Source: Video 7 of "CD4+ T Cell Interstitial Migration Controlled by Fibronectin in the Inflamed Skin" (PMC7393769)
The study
The authors image the ear skin of living, anaesthetised mice by multiphoton microscopy to test how the matrix protein fibronectin affects Th1 effector T cells. They inject pUR4, a peptide that blocks fibronectin matrix assembly, or a control peptide, III-11C, into the ear.

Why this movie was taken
It is the control (III-11C) condition, paired with a pUR4 movie. OVA-specific Th1 cells were transferred into BALB/c mice immunised in the ear with OVA in complete Freund's adjuvant and imaged 3 days later. Green: fluorescently labelled Th1 cells. Red: CD11c+ antigen-presenting cells (APCs), labelled by anti-CD11c-PE injected into the skin 2 h before imaging. White: computed 3D overlap between rendered T cell and APC surfaces, scored as contact. Single 3D perspective view with a bounding box and grid; 60 µm z-stacks, 4 µm steps, about one per minute. The printed clock runs from 0 to about 53 min. Scale bar 20 µm.

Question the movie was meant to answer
How do Th1 cells contact CD11c+ cells over time in control-treated inflamed skin, and how long does each contact last?

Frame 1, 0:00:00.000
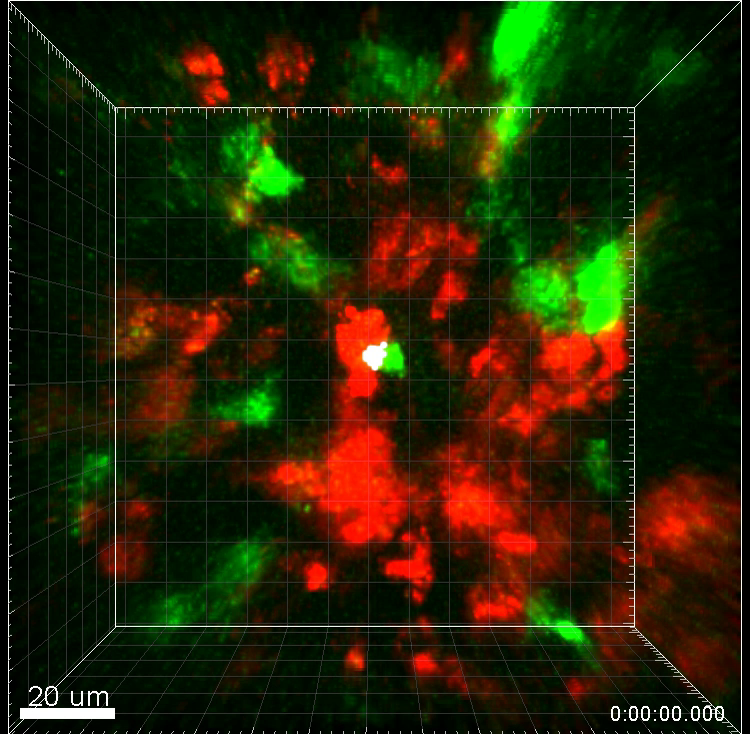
Three days after transfer, OVA-specific Th1 cells have entered the OVA/CFA-inflamed ear dermis and share it with CD11c+ APCs, a population probably made up of dendritic cells and some macrophages. In inflamed skin generally, effector T cells crawl through the matrix, partly by binding fibronectin through αv integrins, and sample APCs. If a T cell's receptor recognises OVA peptide on MHC II, it can slow or stop, form a synapse and release cytokines such as IFN-γ. The III-11C peptide leaves fibronectin assembly intact, so this movie gives the baseline for how Th1 cells meet APCs and how long they stay, to be compared with pUR4.

At the start, one small, compact Th1 cell is already engaged with the flank of an elongated CD11c+ cell near the centre, and the surface overlap scored as contact covers much of the T cell's APC-facing side. Because this contact began before recording, its full duration can only be a minimum. Many CD11c+ cells lie close together below and beside this pair, so a T cell leaving one APC would have other partners nearby. Another Th1 cell appears to abut an APC cluster to the right without a scored contact; it may lie at a different depth or not have been included in the surface analysis. One frame cannot show whether the central T cell is arrested or passing, or whether it is signalling.

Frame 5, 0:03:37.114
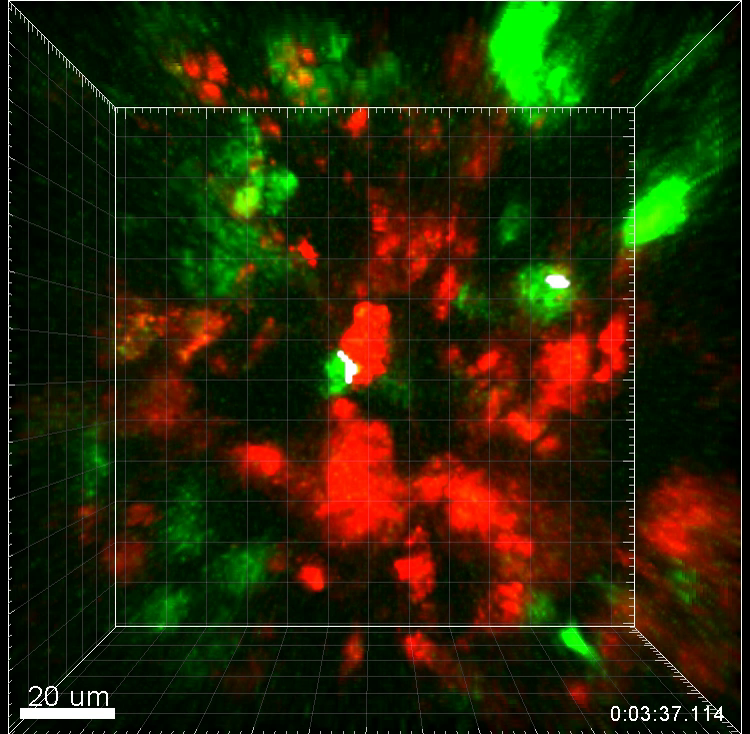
The central Th1 cell is crawling over its APC without letting go. It stretches across the CD11c+ cell within the first minute, then gathers on the opposite flank, about 10 µm away, with overlap scored at every time point. The contact has therefore lasted at least 3.6 min but is mobile, closer to a "kinapse" than an arrested synapse. The T cell probably keeps adhering through integrins while actin flow carries it along, and may scan peptide–MHC as it goes; whether its receptor is signalling is not visible.

To the right, a rounded Th1 cell that stays in place gains a small overlap with a faint CD11c+ patch. The overlap is scored by 0:54, missing at 1:48, then returns and enlarges. This could be repeated touching, or one weak contact near the scoring threshold, given the 4 µm steps. The bright Th1 cell beside it appears to have left the APC cluster within a minute, so that apposition was probably brief, unless a different cell has replaced it.

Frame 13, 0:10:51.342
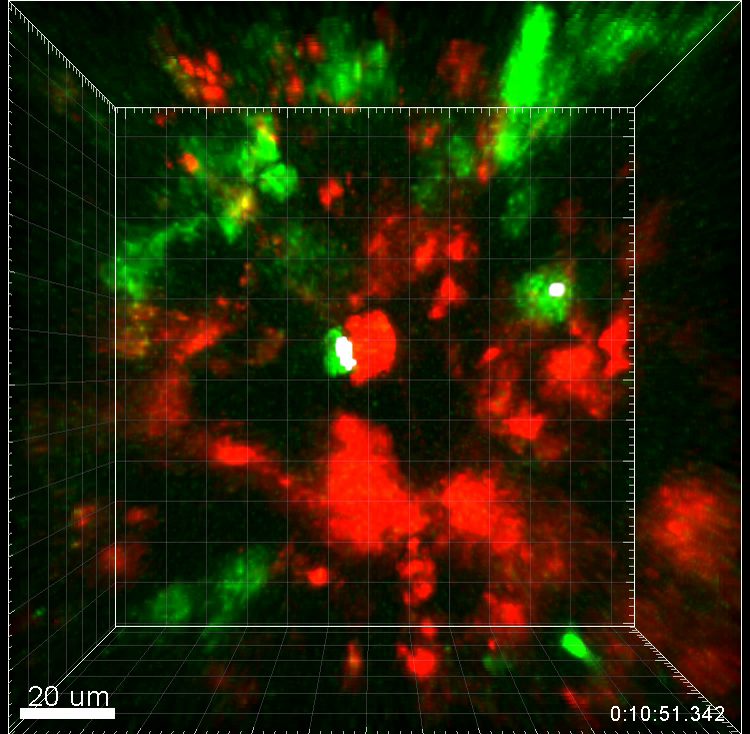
The central Th1 cell has settled from crawling over its APC into a stable hold. It stays compact on the same flank, drifting only about 4–5 µm, and overlap is scored at every time point shown. This contact has now lasted at least 10.9 min, so "kinapse" fits only its opening minutes; it now looks more synapse-like. Antigen recognition could impose such a stop, but adhesion alone could too. The APC meanwhile shortens and rounds, and a gap opens between it and the APC cluster below, perhaps as it retracts a process, with the T cell still attached.

The rounded Th1 cell to the right also stays put, but its small overlap disappears and returns repeatedly. Mixed T cell and CD11c signal remains there at 4:31 without a score, favouring one weak, near-threshold contact over separate visits.

Arrest is not general: the bright Th1 cell beside it migrates out of view by about 8 min, and another stretches in from above, its tip beside a CD11c+ patch without scored contact.

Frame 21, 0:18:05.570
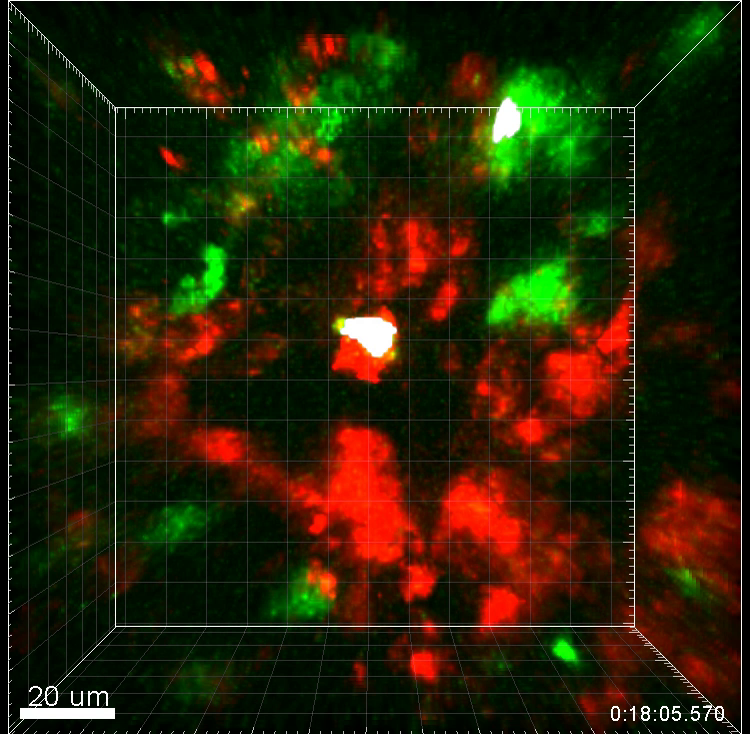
The central Th1 cell is crawling over its APC again, so its synapse-like stop was a pause within one long contact. It holds the same flank until about 13:34, shifts toward the APC's upper edge by 15:22, then spreads over the top by 18:05, when overlap covers nearly all of it. Contact, scored at every time point shown, has lasted at least 18.1 min. The T cell probably repolarised its actin while integrins kept it attached; waning or renewed receptor signalling could each do this, and neither is visible.

The Th1 cell that stretched in from above now gives a contact whose start was recorded. Overlap appears by 11:45, enlarges and persists for at least 6.3 min as the elongated cell becomes more compact, suggesting that it stopped at this APC.

To the right, the rounded Th1 cell's weak overlap still flickers. Another T cell seems to crawl down to it by 17:11. By 18:05 a brighter, elongated cell lies there without scored contact, either the newcomer or the resident repolarising.

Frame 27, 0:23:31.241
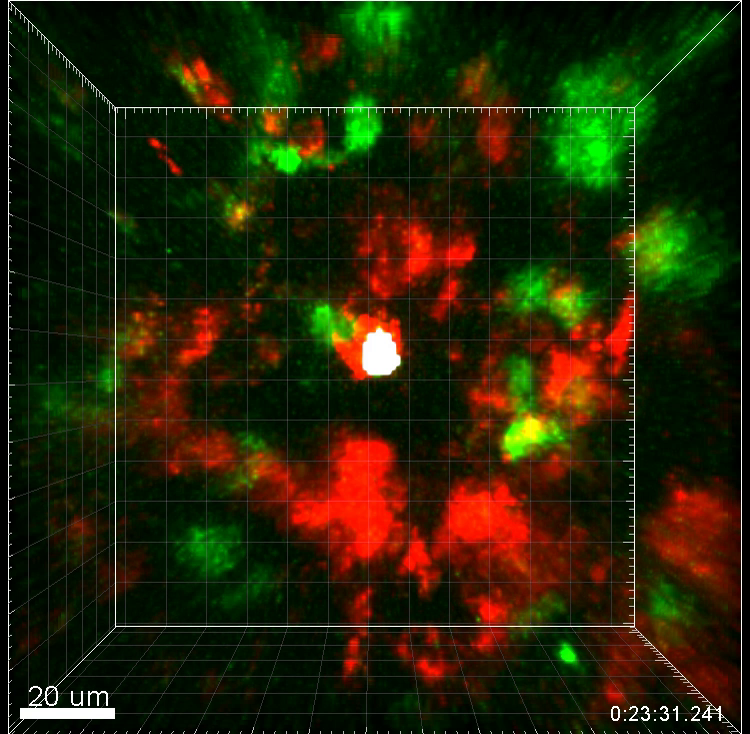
The central Th1 cell crosses its APC within one minute, moving roughly 6–7 µm from the upper edge to the lower flank. It first hangs partly beyond the APC, then gathers there as overlap expands over nearly all of its visible surface by 23:31. This second crawl-then-hold cycle, within a contact of at least 23.5 min, suggests that integrin adhesion keeps the pair together while the T cell repolarises; renewed antigen signalling is possible but unseen.

A second Th1 cell appears to travel about 50 µm past the neighbouring APC cluster, at roughly 10 µm/min, and reaches the same APC's opposite side without scored contact. It may be sampling APCs or following chemokine.

The upper contact shrinks and ends between 20:48 and 21:42 as its T cell separates from the faint APC, giving a measured duration of about 9–11 min.

To the right, one Th1 cell remains while another extends down into the APCs, suggesting that resident and newcomer were both present. Two small overlaps at 22:36 vanish by 23:31, although mixed signal persists, so scoring may miss contact here.

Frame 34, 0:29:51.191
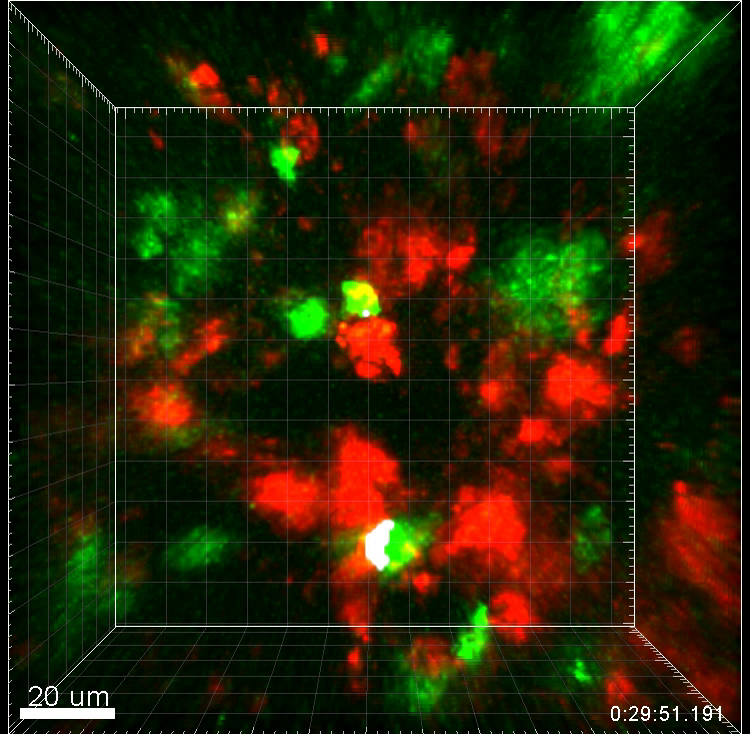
The central Th1 cell's long hold on its APC loosens almost to release. It clings to the lower edge until 25:19, stretches along the flank facing its neighbour at 26:14 and reaches the upper edge by 27:08, with overlap scored at each step. One cell therefore most likely crawled around the APC while staying attached, and because the neighbouring T cell stays parked alongside as a separate body, a swap is unlikely. Overlap then shrinks, goes unscored at 28:56 and returns only as a dot at 29:51, so contact has lasted at least 28 min. Mixed CD11c signal over this T cell could be an APC process at another depth or acquired membrane; waning receptor signalling might explain the loosening, but is not visible.

A Th1 cell from the right-hand APCs travels about 37 µm at roughly 8 µm/min, skirting one APC without scored contact. It stops at the lower cluster, where broad overlap starts by 28:02 and persists to 29:51. Thus Th1 cells alternate between travel and selective attachment. At the right-hand site the flickering overlap is gone, yet T cells remain: two dim ones stay, and a bright one crawls in past a faint CD11c+ patch, about 19 µm at 5 µm/min, and merges with them into a broad, unscored group.

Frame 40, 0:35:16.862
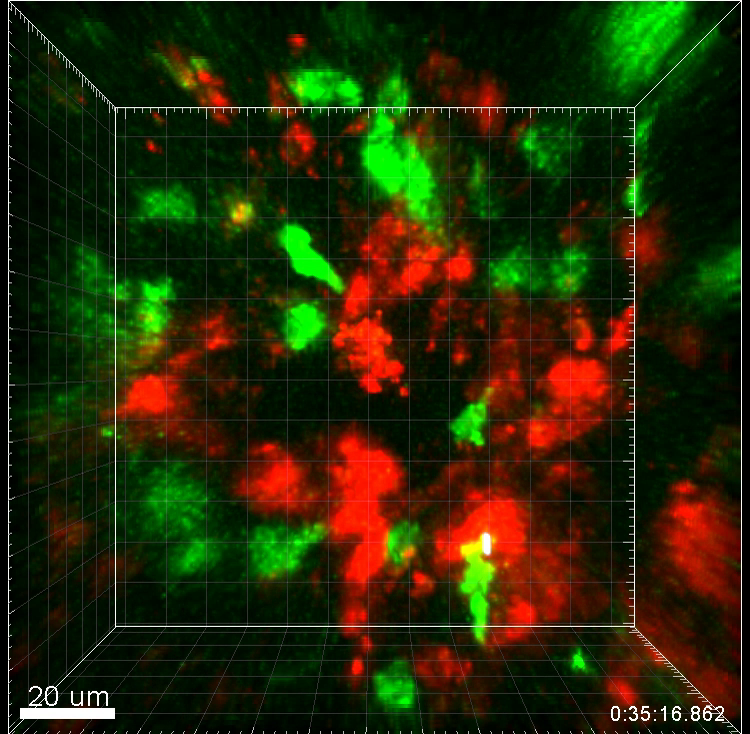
The long central contact has ended: the Th1 cell above the APC stays unscored from 30:45, then polarises and crawls about 12 µm away, its narrow tail trailing toward the APC by 35:16. The recorded contact lasted about 30 min, or up to 35 min if the mixed signal marks unscored touching. That CD11c signal stays behind as a separate patch, favouring an APC process or neighbouring APC over acquired membrane. The tail is probably a uropod, pulled free by myosin contraction as integrins let go. The neighbouring Th1 cell stays rounded without scored contact, so stopping does not require a detected APC partner.

At the lower cluster, overlap broadens, then ends between 33:28 and 34:22, giving about 5–7 min; T-cell signal then lies on both sides of the APC, so its cell crossed over or a second cell took part. Nearby, an elongated Th1 cell creeps toward another APC and makes contact at its tip by 35:16. From the right-hand group, T-cell signal spreads onto the upper central APC and scores one dot at 34:22, while two dim cells stay behind. Another Th1 cell crosses the right-hand APCs at roughly 8 µm/min unscored, and left-hand overlaps last only single time points. Contacts here therefore range from glancing to prolonged.

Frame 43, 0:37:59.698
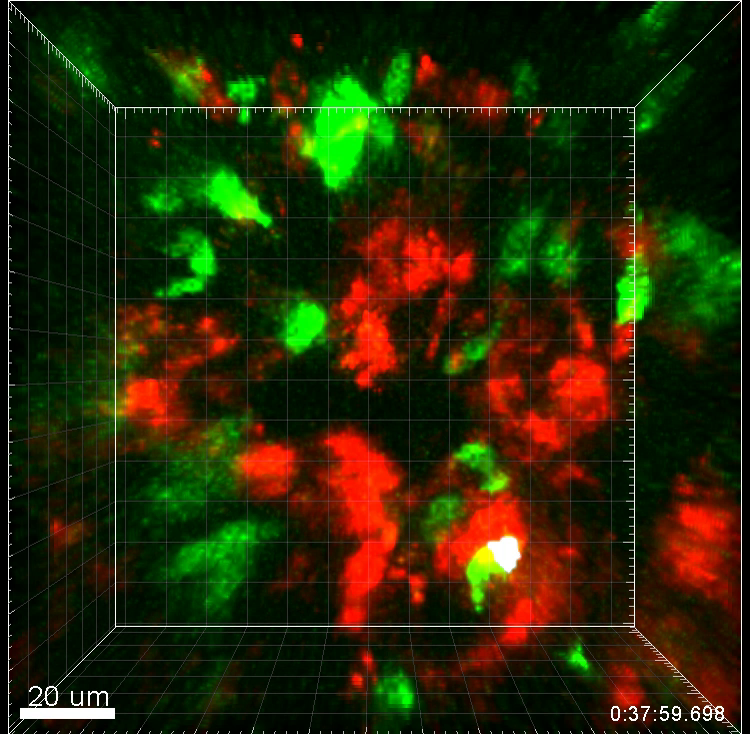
The elongated Th1 cell at the lower right APC is turning a tip contact into a broad engagement. Its front pushes farther across the APC while its rear draws in and its body shortens, and overlap grows strongly by 37:05–37:59, about 2.7 min after the first tip contact. Integrins may be anchoring the front as myosin pulls up the rear; antigen recognition could promote this spreading, but signalling is not visible. A second Th1 cell, the one that crossed the right-hand APCs, crawls on at roughly 7 µm/min and bends its path to the same APC's upper edge without scored contact, so one APC may attract several T cells.

Elsewhere, search continues. The Th1 cell that left the central APC crawls on at about 7 µm/min, crossing a small CD11c+ patch unscored; the patch stays put, so the cell passes it or lies at another depth. Near the left-hand APCs, a Th1 cell extends a protrusion, then its body follows, which suggests actin-led steering. Bright Th1 cells crowd together above the central APCs, while the rounded central cell remains stationary and unscored.

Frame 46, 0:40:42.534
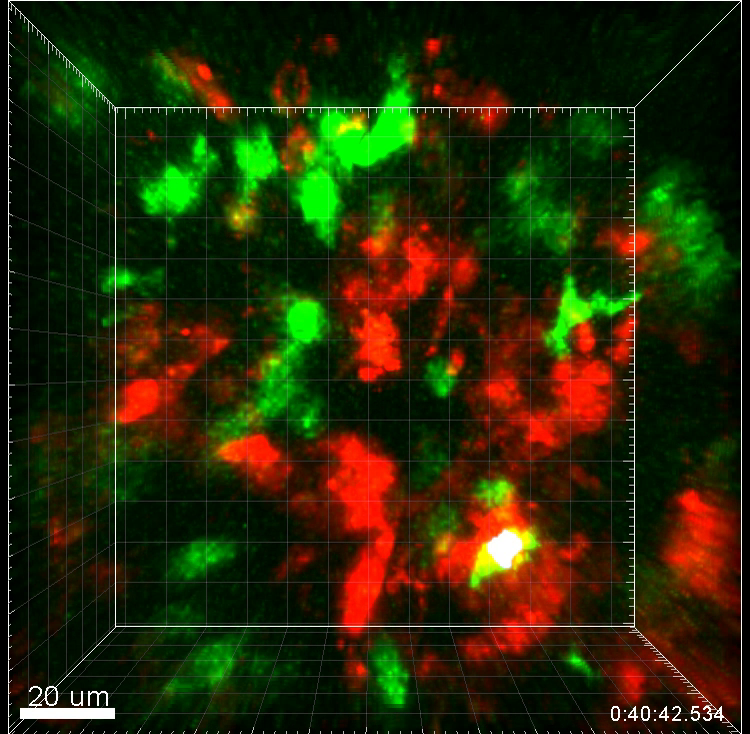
The Th1 cell at the lower right APC has stopped and spread, while others keep searching around it. Its front stays in place and its trailing end draws in, leaving a broad cell draped across the APC. Overlap goes unscored at 39:48 and returns at 40:42, but mixed signal covers the cell throughout, so this is probably a scoring lapse rather than detachment. The contact has then lasted about 5.4 min since it began. Antigen recognition or adhesion alone could hold it. The second Th1 cell gathers against the APC's upper edge, still unscored.

Near the right-hand APCs, a Th1 cell crawls inward about 13 µm and puts out several branches, perhaps probing competing paths through the matrix. Above, a Th1 cell emerges from a crowded T-cell group and extends toward the central APCs. The cell that left the central APC can no longer be followed confidently among its neighbours. The rounded central cell stays put while a dimmer Th1 cell extends up to its side, possibly at another depth.

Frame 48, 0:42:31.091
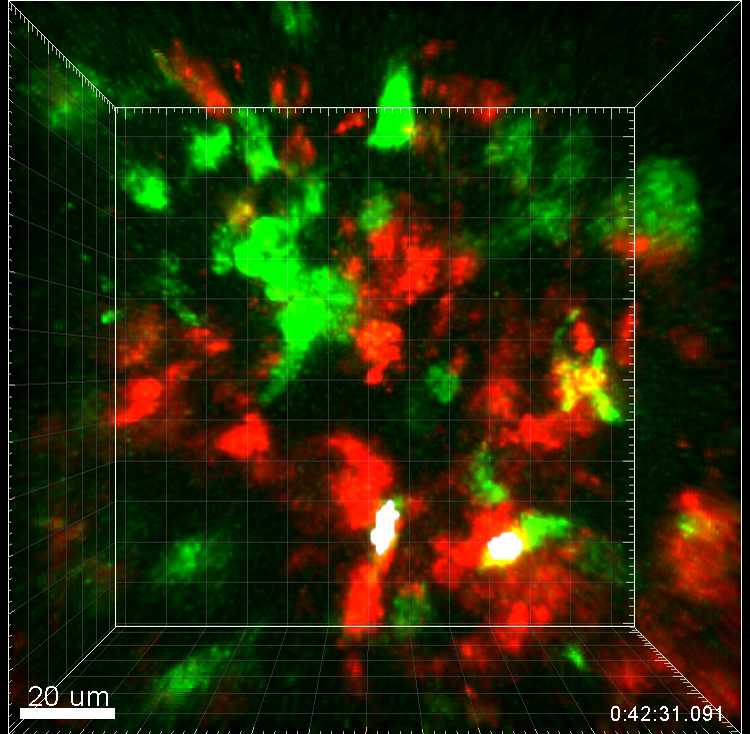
Several Th1 cells converge on APCs, and a new contact shows how mobile such contacts can be. Overlap appears on the lower elongated APC at 41:36 and lies about 12 µm farther up its narrow stretch 54 seconds later. If one Th1 cell produces both overlaps, it is gliding along the APC like a "kinapse", probably holding through integrins while actin drives it forward.

The Th1 cell at the lower right APC remains engaged, about 7 min after first contact. Its lower trailing end withdraws and a protrusion extends off the opposite side, suggesting repolarisation, though not yet departure.

The branched Th1 cell commits to one path: a branch reaches the right-hand APC first, then the body follows, about 15 µm overall. Broad mixed signal there is unscored, so contact is possible but unproven.

Above, bright Th1 cells move down to the rounded central cell and form a seemingly continuous group beside the central APCs. They may share a path or chemokine cue, or simply overlap in depth.

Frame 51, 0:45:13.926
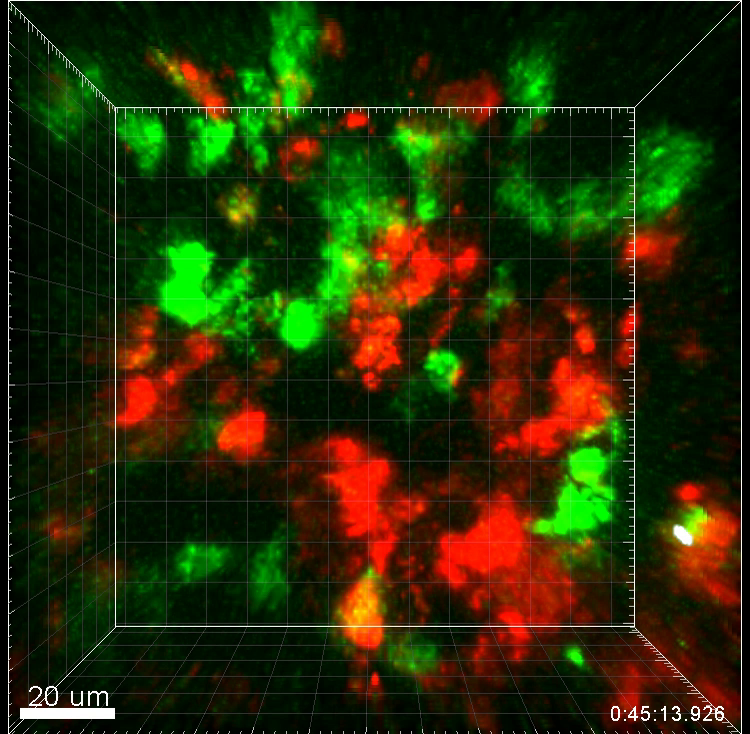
Three Th1 cells disengage from APCs and resume crawling. The Th1 cell at the lower right APC completes its repolarisation: overlap ends between 43:25 and 44:19, its body now beyond the APC with a tail still pointing back. That contact lasted about 8–10 min, and the departure suggests that actin drove a new front as adhesions at the rear released. The branched Th1 cell also moves on, about 17 µm down from the right-hand APC to meet the departing cell, so its stay there was only a visit. On the elongated APC, scored contact lasts about 2–4 min: the T cell pushes out on one side of the narrow stretch at 43:25 and has crawled off that side by 44:19. Mixed signal then appears at the APC's lower end, where a different Th1 cell reaches over from the other side, so one APC is visited in turn.

The crowded central group separates, so it was not a stable cluster. One bright Th1 cell crawls left at about 7 µm/min, scoring one brief touch at its broad leading edge, while the rounded central cell remains parked. A small contact starts on the far-right APC by 44:19 and persists.

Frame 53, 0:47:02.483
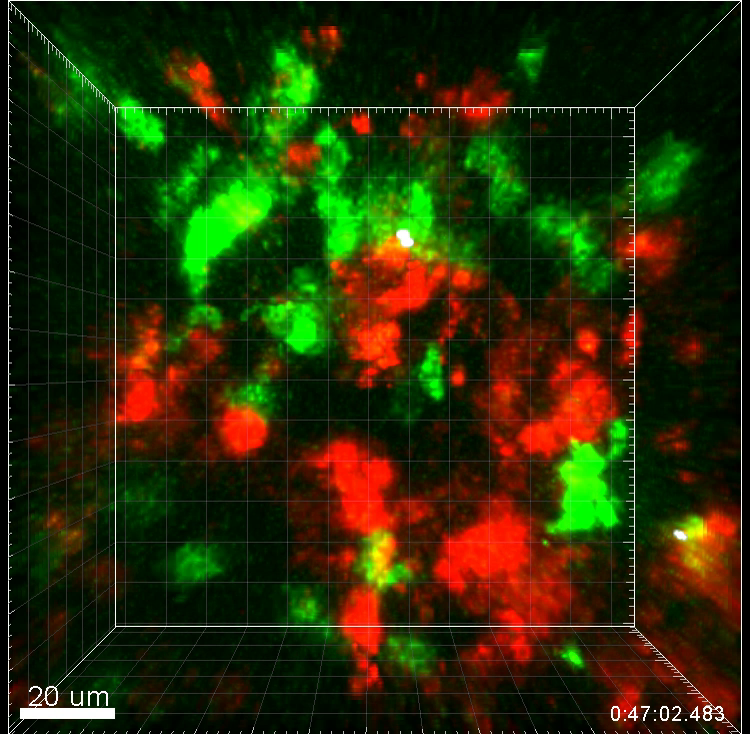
Th1 cells are still shifting between search and attachment. The bright T cell that was crawling left has turned: its broad front swings up and to the right while its narrow end stays behind, and the body stretches to about 25 µm, moving at roughly 7 µm/min. It spreads across a small CD11c+ patch without scored contact. Such a turn suggests that a new actin-rich front took over, perhaps steered by chemokine or matrix; no cue is visible.

On the lower elongated APC, the newly arrived T-cell signal shifts about 11 µm up to the narrow stretch and leaves the APC's lower part almost purely CD11c+. The second Th1 cell crawling along the APC's surface would explain this, although overlap is unscored.

T cells gather at the upper edge of the central APC; mixed signal at 46:08 becomes scored contact by 47:02, too recent to call a stop. The far-right contact has lasted at least 2.7 min, though its overlap enlarges, then shrinks. The bright T cells beside the right-hand APCs pause there unscored, with only local reshaping, so leaving one APC did not lead to sustained migration.

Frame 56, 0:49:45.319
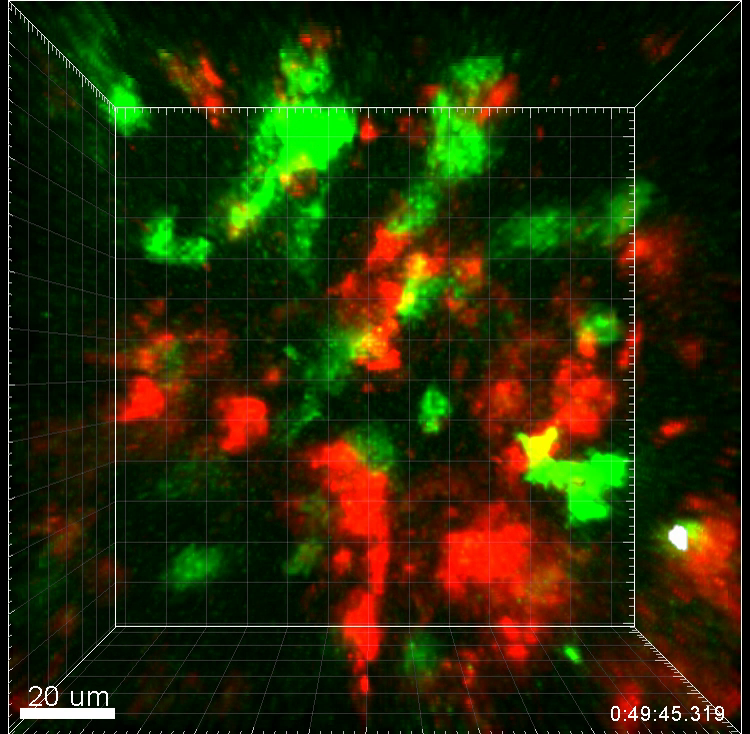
Th1 cells keep engaging APCs while moving. The contact at the central APC's upper edge is scored until 47:56 and gone by 48:51, when a Th1 cell appears stretched down the APC's flank. Mixed signal remains there at 49:45, so the cell probably slid along the APC, kinapse-like, rather than detaching. The long-parked rounded Th1 cell is last seen intact at 48:51; by 49:45 an elongated cell reaches this APC's lower flank, probably the same cell repolarising.

The bright upper Th1 cell crawls on at about 7 µm/min past a second CD11c+ patch. Its narrow tail still reaches the first patch, suggesting that front protrusion outpaced rear release.

On the lower elongated APC, T-cell signal travels about 23 µm to the upper end, strengthening the case for gliding. From the paired Th1 cells paused at the right-hand APCs, one probably sends an arm onto an APC by 48:51, and its tip broadens there, still unscored. The far-right contact enlarges until 48:51, shrinks by 49:45 and has lasted at least 5.4 min, so a longer hold coexists with scanning.

